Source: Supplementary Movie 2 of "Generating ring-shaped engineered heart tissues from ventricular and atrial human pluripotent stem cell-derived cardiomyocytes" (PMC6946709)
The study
The authors direct human embryonic stem cells (HES3-NKX2-5 eGFP reporter line) to become atrial or ventricular cardiomyocytes, embed about 2 million of them in a collagen gel to make engineered heart tissues (EHTs), and compare the two tissue types.

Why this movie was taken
It is part of the basic description of the EHTs. The gel condenses in circular molds for 3 days, and the rings are then moved onto passive silicon stretchers. The movie shows whole EHTs, one type after the other: the opening frame is labelled atrial and the last frame ventricular. The supplement describes both as suspended on silicon stretchers. No drug, electrical pacing or fluorescent marker is mentioned for this movie; the colours appear to be those of ordinary light imaging. A scale bar is drawn, but its length is not given. Tissue age, frame interval and playback speed are not stated, and no clock is printed.

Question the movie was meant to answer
What do atrial and ventricular EHTs look like as whole tissues, and what movement, if any, does each show without stimulation?

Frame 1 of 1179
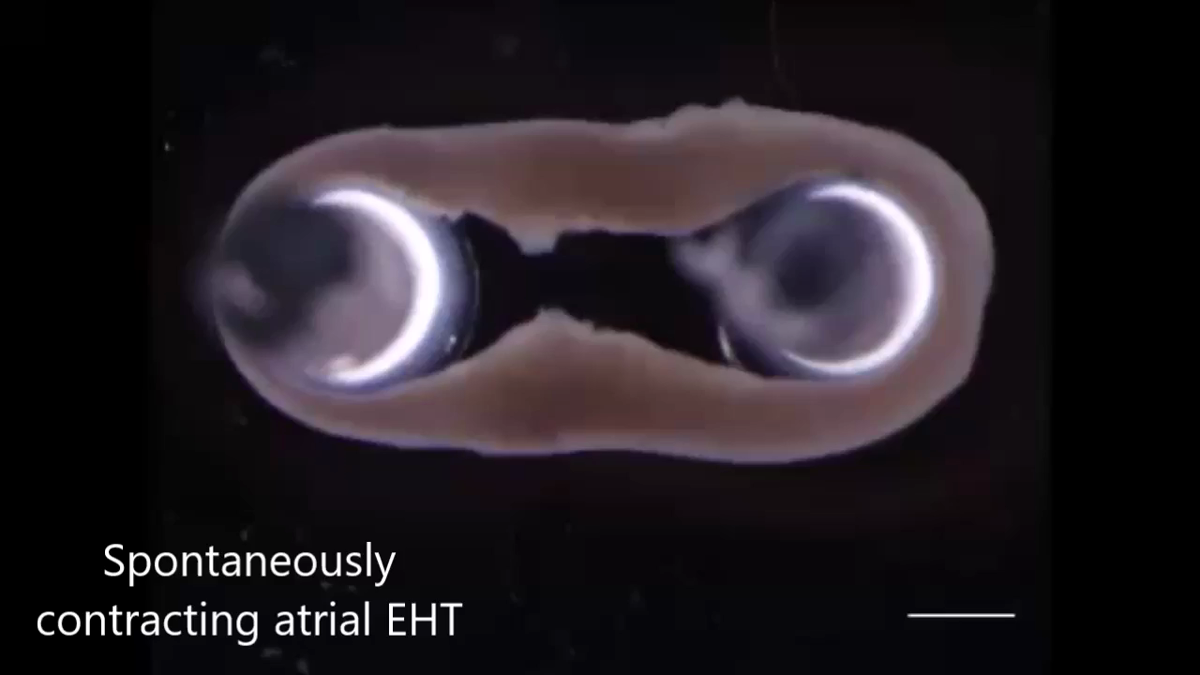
This tissue is a loop of human atrial cardiomyocytes, derived from embryonic stem cells, in a collagen gel that the cells have compacted into one continuous band. The band now wraps both posts of the silicon stretcher as two thick arms joined by thinner bends, so the cells have held the matrix together under load. The arms bulge and fray along their inner edges, probably where cells and gel condensed unevenly in the circular mold.

In cardiac muscle generally, each beat begins when a cell depolarises by itself; gap junctions pass the action potential on, L-type calcium entry triggers calcium release from the sarcoplasmic reticulum, and sarcomeres shorten. Immature stem cell-derived cardiomyocytes often pace themselves, and atrial-type cells usually beat faster and with shorter action potentials than ventricular ones. The posts resist shortening, so synchronous contraction should tense the arms and draw the posts together.

The movie asks whether each tissue type beats unprompted, and how. The label calls this EHT spontaneously contracting, but a single frame cannot show whether the muscle is relaxed or mid-beat. Ordinary light also reveals neither voltage nor calcium, so later movement of the arms and posts must serve as the readout of excitation.

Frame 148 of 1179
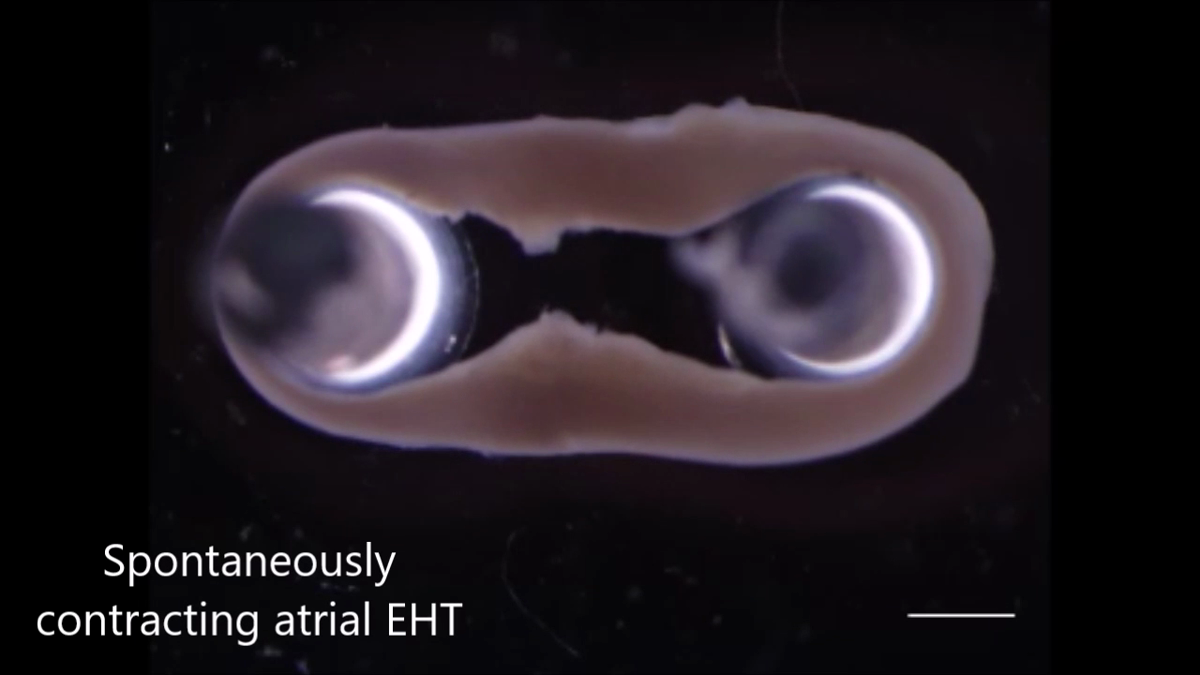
The atrial muscle beats regularly throughout this stretch. Four twitches are complete and a fifth is rising by the current frame, about 32 frames apart, with no pacing mentioned, so self-generated depolarisation probably sets the rhythm. At each beat the arm with the broad inward bulge swings outward by about 1% of the ring's width, opening the narrowest part of the gap by about 6%, then springs back. Each twitch takes up to half the cycle; the muscle then rests, with no lasting contracture or tearing.

The posts do not move measurably, so the contraction is nearly isometric at the ends: sarcomeres raise tension, and that tension straightens the inward-bowed arm. Still posts are therefore a weak readout of excitation, and the free arms a better one.

The arm with the rough outer tip moves first, sliding along its length, and the bulging arm follows about four frames later in every beat. Excitation probably starts in or near the first arm and travels round the ring, although one arm could also tug on the other mechanically.

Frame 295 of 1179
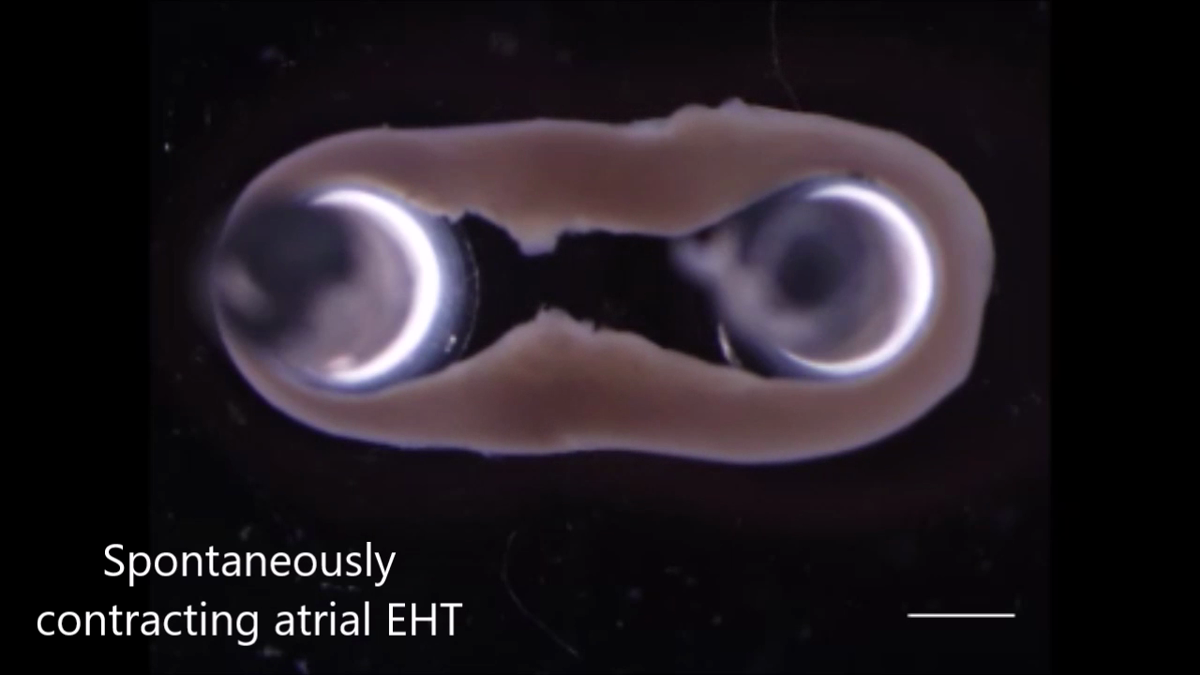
The atrial muscle keeps its rhythm: it finishes the beat that was rising and makes four more, still about 32 frames apart and of almost the same size. The bulging arm swings outward and returns each time, while both posts hold still, so this is active shortening against a stiff load and not drift of the whole tissue. Every beat relaxes back to the same resting position, so calcium removal and elastic recoil keep up with the pace and no contracture builds.

The tip-bearing arm again leads and the bulging arm follows about four frames later, a constant order that favours a fixed pacemaker site and a repeated path of excitation. The tip-bearing arm relaxes differently after the last beat: in earlier beats its outer edge at the end away from the tip bowed outward late, and this time it does not.

By the current frame, that arm's free middle has moved very slightly inward. The same small dip opened each earlier beat, so this is probably the onset of another twitch. The posts and the steady size of the beats still give no force, and the frame count gives no true rate.

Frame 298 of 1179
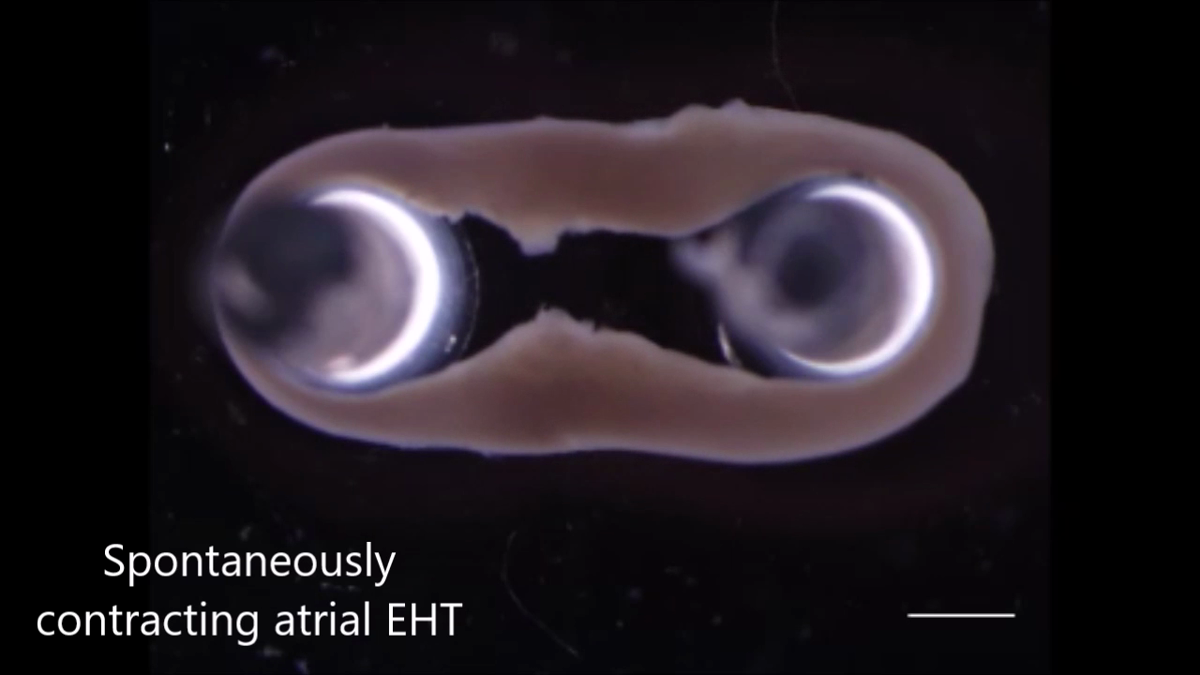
The atrial muscle appears to be starting another beat. Over these three frames the free middle of the tip-bearing arm dips slightly inward and its rough outer tip begins to slide along the arm, the sequence that opened every earlier beat, while the bulging arm and both posts are still at rest. The movement is only just large enough to resolve.

The timing is unusual. This onset comes about 24 frames after the last one, where earlier onsets were about 32 frames apart, so the muscle may be firing early. A premature depolarisation, from the usual pacemaker site or another one, would do this, and the altered relaxation of the same arm just before would fit a changed path of excitation. Atrial tissues made this way are reported to fall mostly into fast, irregular reentrant activity (PMC7979785), which makes an early beat plausible here. An unmarked edit in the clip could imitate it, and one onset without its twitch cannot decide. Until now this ring has beaten regularly with clear rests.

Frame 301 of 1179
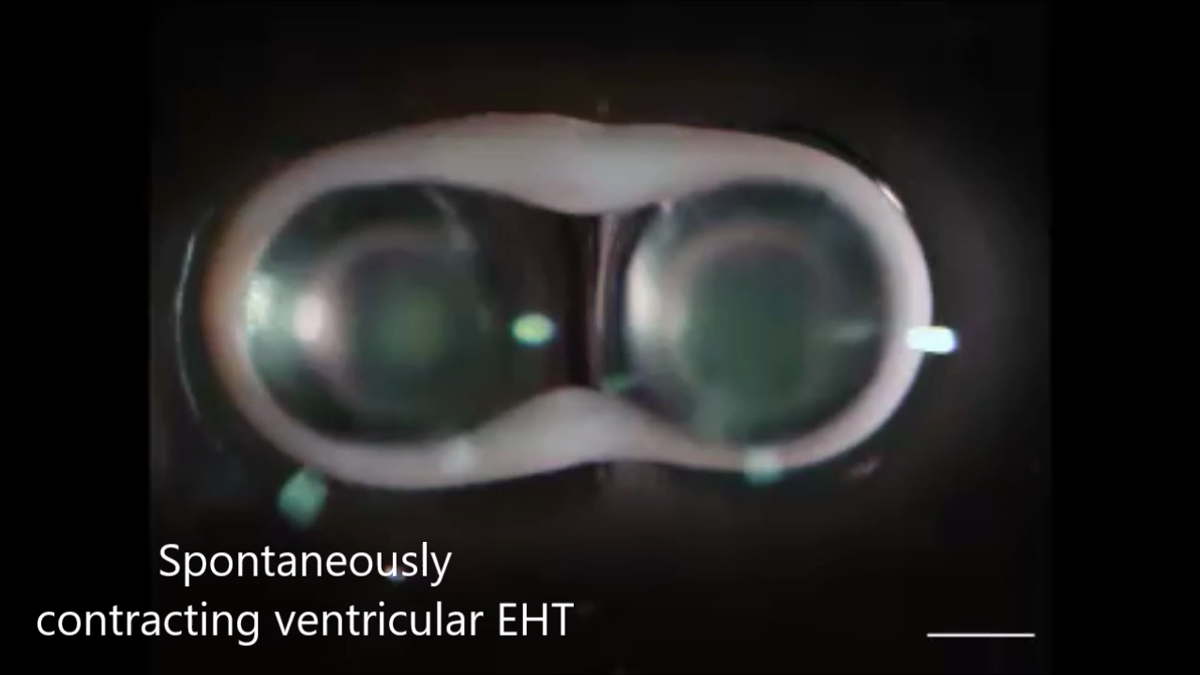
The subject is now a different tissue, a ring of ventricular cardiomyocytes, so the sudden change of form is a cut and not a contraction. These cells have also compacted their collagen into a closed band, but a more slender and smoother-edged one. The muscle thins where it wraps each post and thickens inward along the free spans, probably because the posts stretch and flatten it while cells and matrix condense freely between them. The posts sit closer together relative to their width; stretcher setting could explain this as easily as muscle tension. Differences in lighting and possibly magnification mean that the paler tissue is no evidence of cell density or maturity.

The ventricular muscle holds still over its first three frames, so no beat is seen yet. Ventricular-type cells generally have longer action potentials, and standard engineered tissues twitch more slowly and more forcefully than atrial-type ones (PMC6294072), so a contraction here may move the posts more. The cut interrupts the atrial muscle just as another beat seemed to begin, so its size and course remain unknown.

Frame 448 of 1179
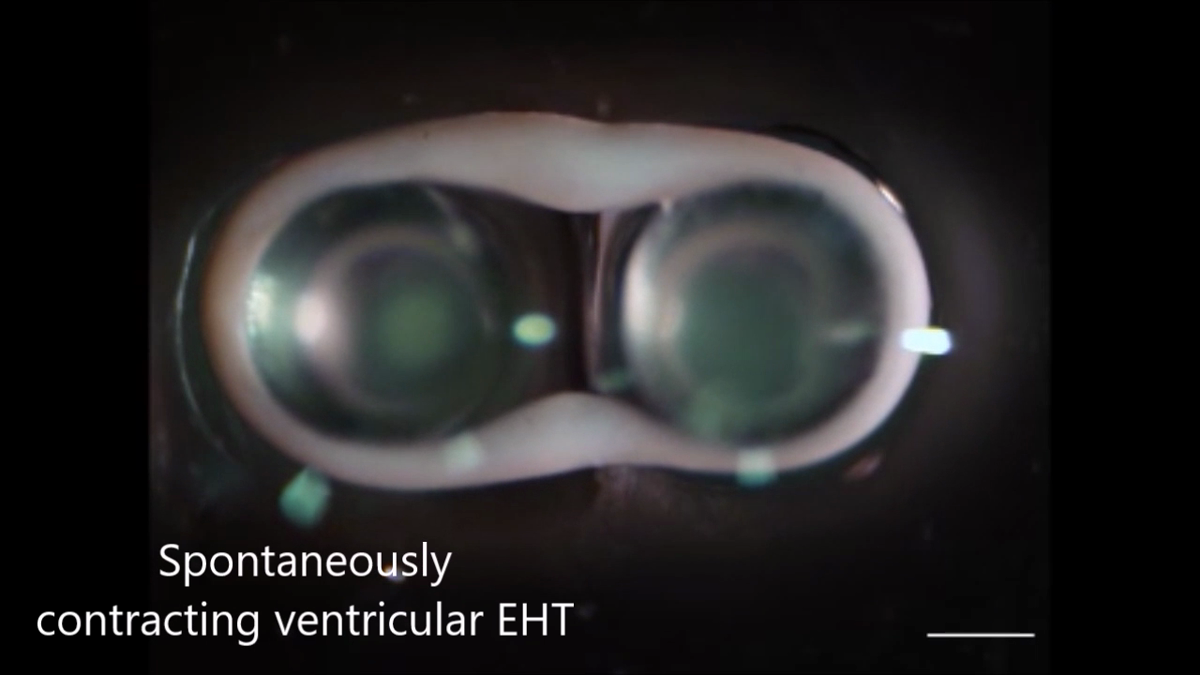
The ventricular muscle beats strongly and regularly, with seven contractions in this interval about 23 frames apart; the current frame catches the seventh roughly half relaxed. In each one the two post-wrapped ends draw together by about 1% of the ring's length, one end moving about three times as far as the other, and the visible posts lean toward each other. Drift would carry both ends the same way. At the same time the free spans swing outward and widen the gap between them by about 9%, as tension straightens the inward-bowed arms.

Calcium-activated sarcomeres shortening together in both arms would pull this way, and the moving posts show that this contraction is not isometric, unlike that of the mounted atrial ring. Stiffness of the two stretchers may differ, so the contrast need not reflect muscle force alone.

Both arms and the more mobile end move within less than one frame of each other, so excitation probably reaches the whole loop quickly through gap junctions. No pacing is mentioned, and the even intervals suggest self-generated depolarisation. A twitch lasts about seven frames at half height, leaving a clear rest in each cycle.

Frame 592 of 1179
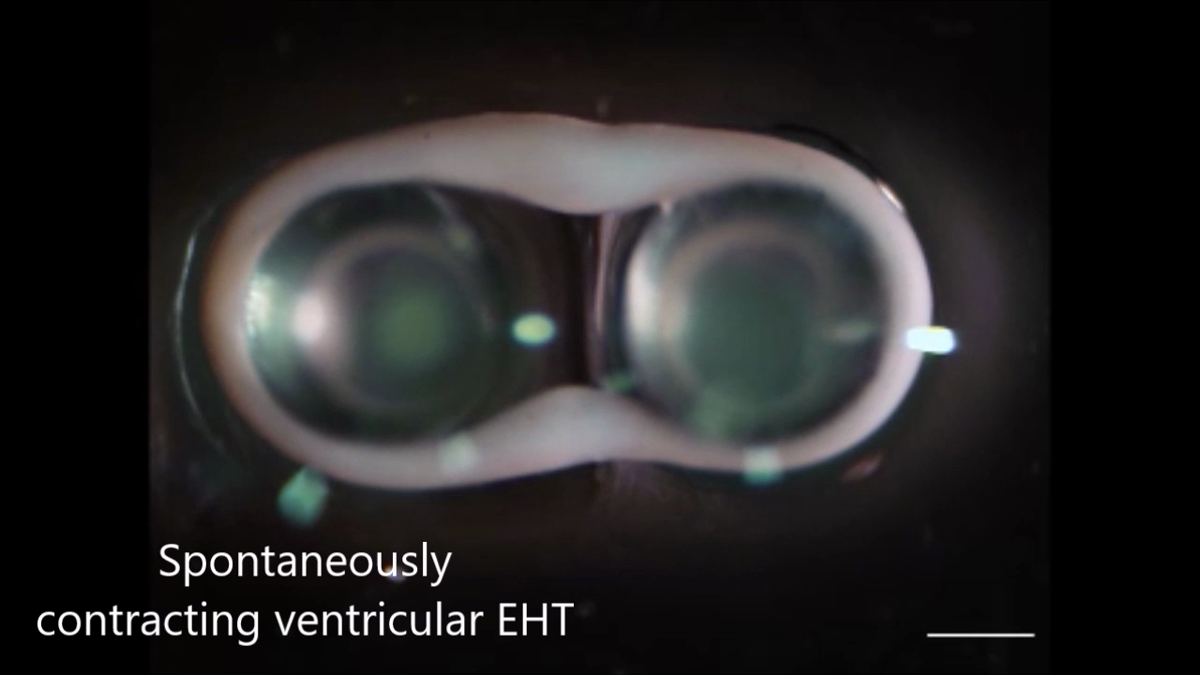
The ventricular muscle finishes relaxing and then beats six more times at the same pace, about 23 frames apart, and by the current frame it has almost returned to its long resting posture after the last of these. Each beat repeats the same movements at nearly the same size: the more mobile end draws in and returns, and the slimmer arm's thick free span swings outward and then sags back toward the opposite arm. Thirteen contractions of constant size make a steady intrinsic rhythm by far the simplest reading, with no sign of fatigue, missed beats or building contracture.

Relaxation follows each peak without delay. As calcium is pumped back into the sarcoplasmic reticulum and out of the cell, crossbridges should detach, letting the silicon posts and collagen re-lengthen the band. A short quiet phase then separates the beats, probably while pacemaker-like cells depolarise toward threshold.

The less mobile end moves only about a third as far throughout, so the load or stiffness probably differs between the two sides. Playback speed is unknown, so the interval gives regularity but no rate in beats per minute.

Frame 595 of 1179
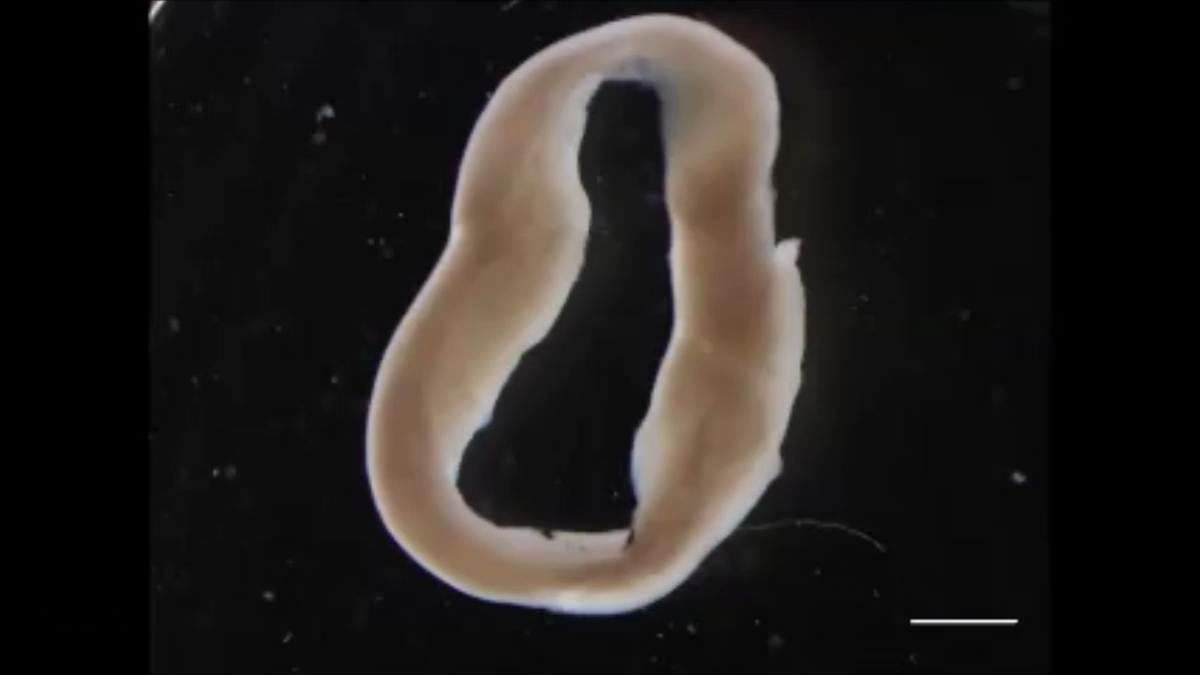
The subject is now another EHT, so this abrupt change of form is a cut and tells us nothing about how the ventricular muscle's cycle ended. No label identifies this ring; its thick arms and ragged inner edge recall the atrial tissue, but that likeness cannot settle its cell type.

No posts are visible, so the ring appears to be off the stretcher, although the supplement describes the tissues as suspended. It remains an elongated closed loop with a narrow lumen, flattened at both ends, rather than springing into a circle. The cells and compacted collagen have probably set into a shape imposed by earlier stretching. A loose flap along one arm suggests incomplete compaction or handling damage.

If the ring is free, sarcomeres would work against only the elasticity of their own matrix and the drag of the medium. Beats should then appear as larger shortening or lumen narrowing than on posts, but this view alone shows none.

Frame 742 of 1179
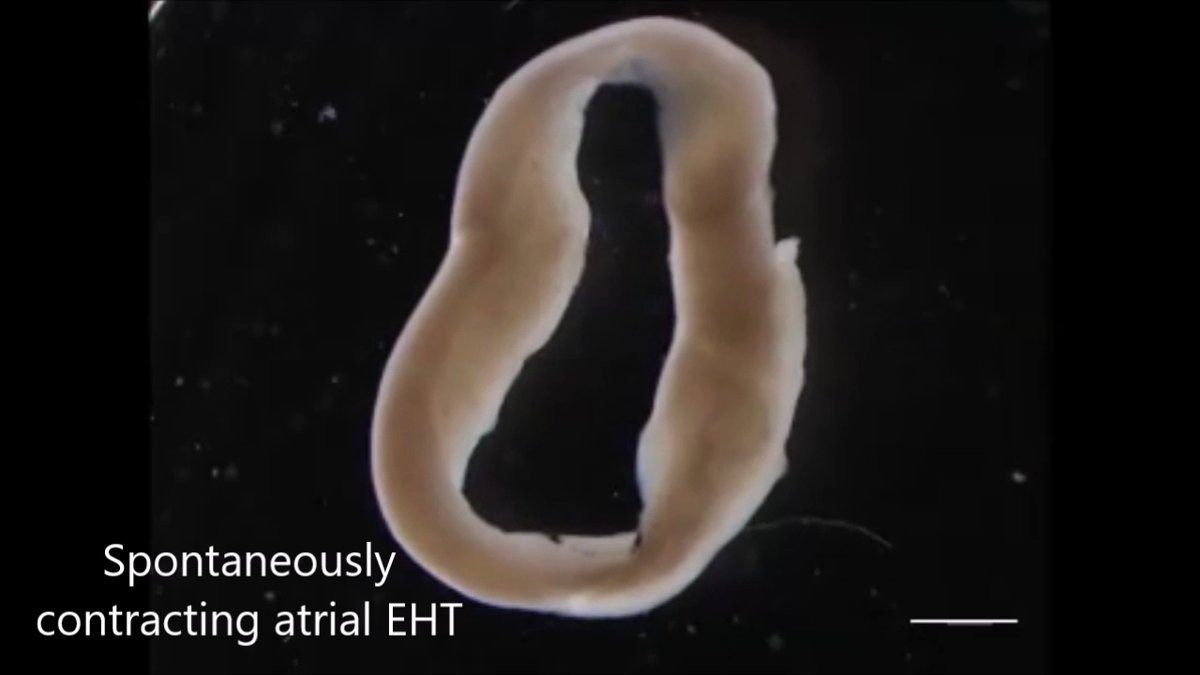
This ring is atrial, as the label now states, which settles the identity I left open, and it beats regularly. Five contractions fall in this interval, about 30 to 35 frames apart, and by the current frame the last is ending. Each shortens the ring by about 1% and briefly widens it by about 1 to 2%, so the large shortening I expected from an unloaded ring does not appear.

The beat passes round the loop in sequence. First the upper part of the arm carrying the flap bulges outward, opening the lumen by about 2%; then that arm's lower end swings into the lumen; a few frames later the opposite arm moves inward too, and the lumen is about 2 to 3% smaller than at rest before it recovers. The outline's perimeter hardly changes, so the muscle mostly bends its thick band. An orderly sequence like this fits excitation travelling through gap junctions from a self-depolarising site, and a passive pivot would not produce it.

Between beats the ring lies still for about half the cycle. After each beat it comes to rest a fraction of a percent away from its previous position, as an unanchored ring could, though nearby particles also drift.

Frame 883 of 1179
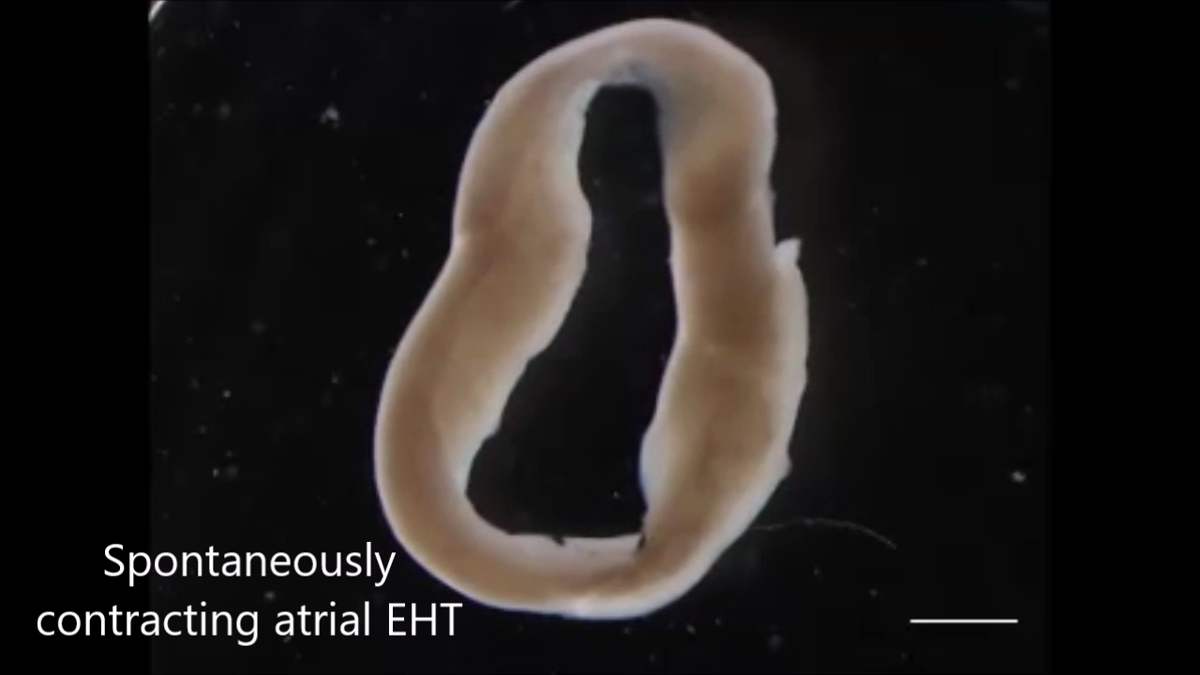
The atrial muscle continues to beat without stimulation being mentioned: four more contractions fall in this interval, about 32 to 37 frames apart, and by the current frame the last is nearly over. Each repeats the earlier order. The flap-bearing arm bulges outward above, its lower end then pulls toward the lumen, and the opposite arm follows, so the lumen first widens and then narrows by a few percent. A repeated order favours one origin and one path of excitation.

The long rests are informative. Most atrial tissues of this kind are reported to show continuous fast, irregular reentrant activity (PMC7979785); a wave circulating without pause should leave some part of the band always moving. This ring is quiet for roughly half of each cycle, so it is probably driven by spontaneous depolarisation and not by sustained reentry, although motion alone cannot exclude electrical activity in weakly contracting areas.

The lower lobe also shifts sideways, but in small steps that accompany the beats and not as a creep between them, and a loose fibre beside it is tugged at each beat. The contractions therefore probably push the unanchored ring. Its small excursions may reflect weak twitches or a thick, stiff band.

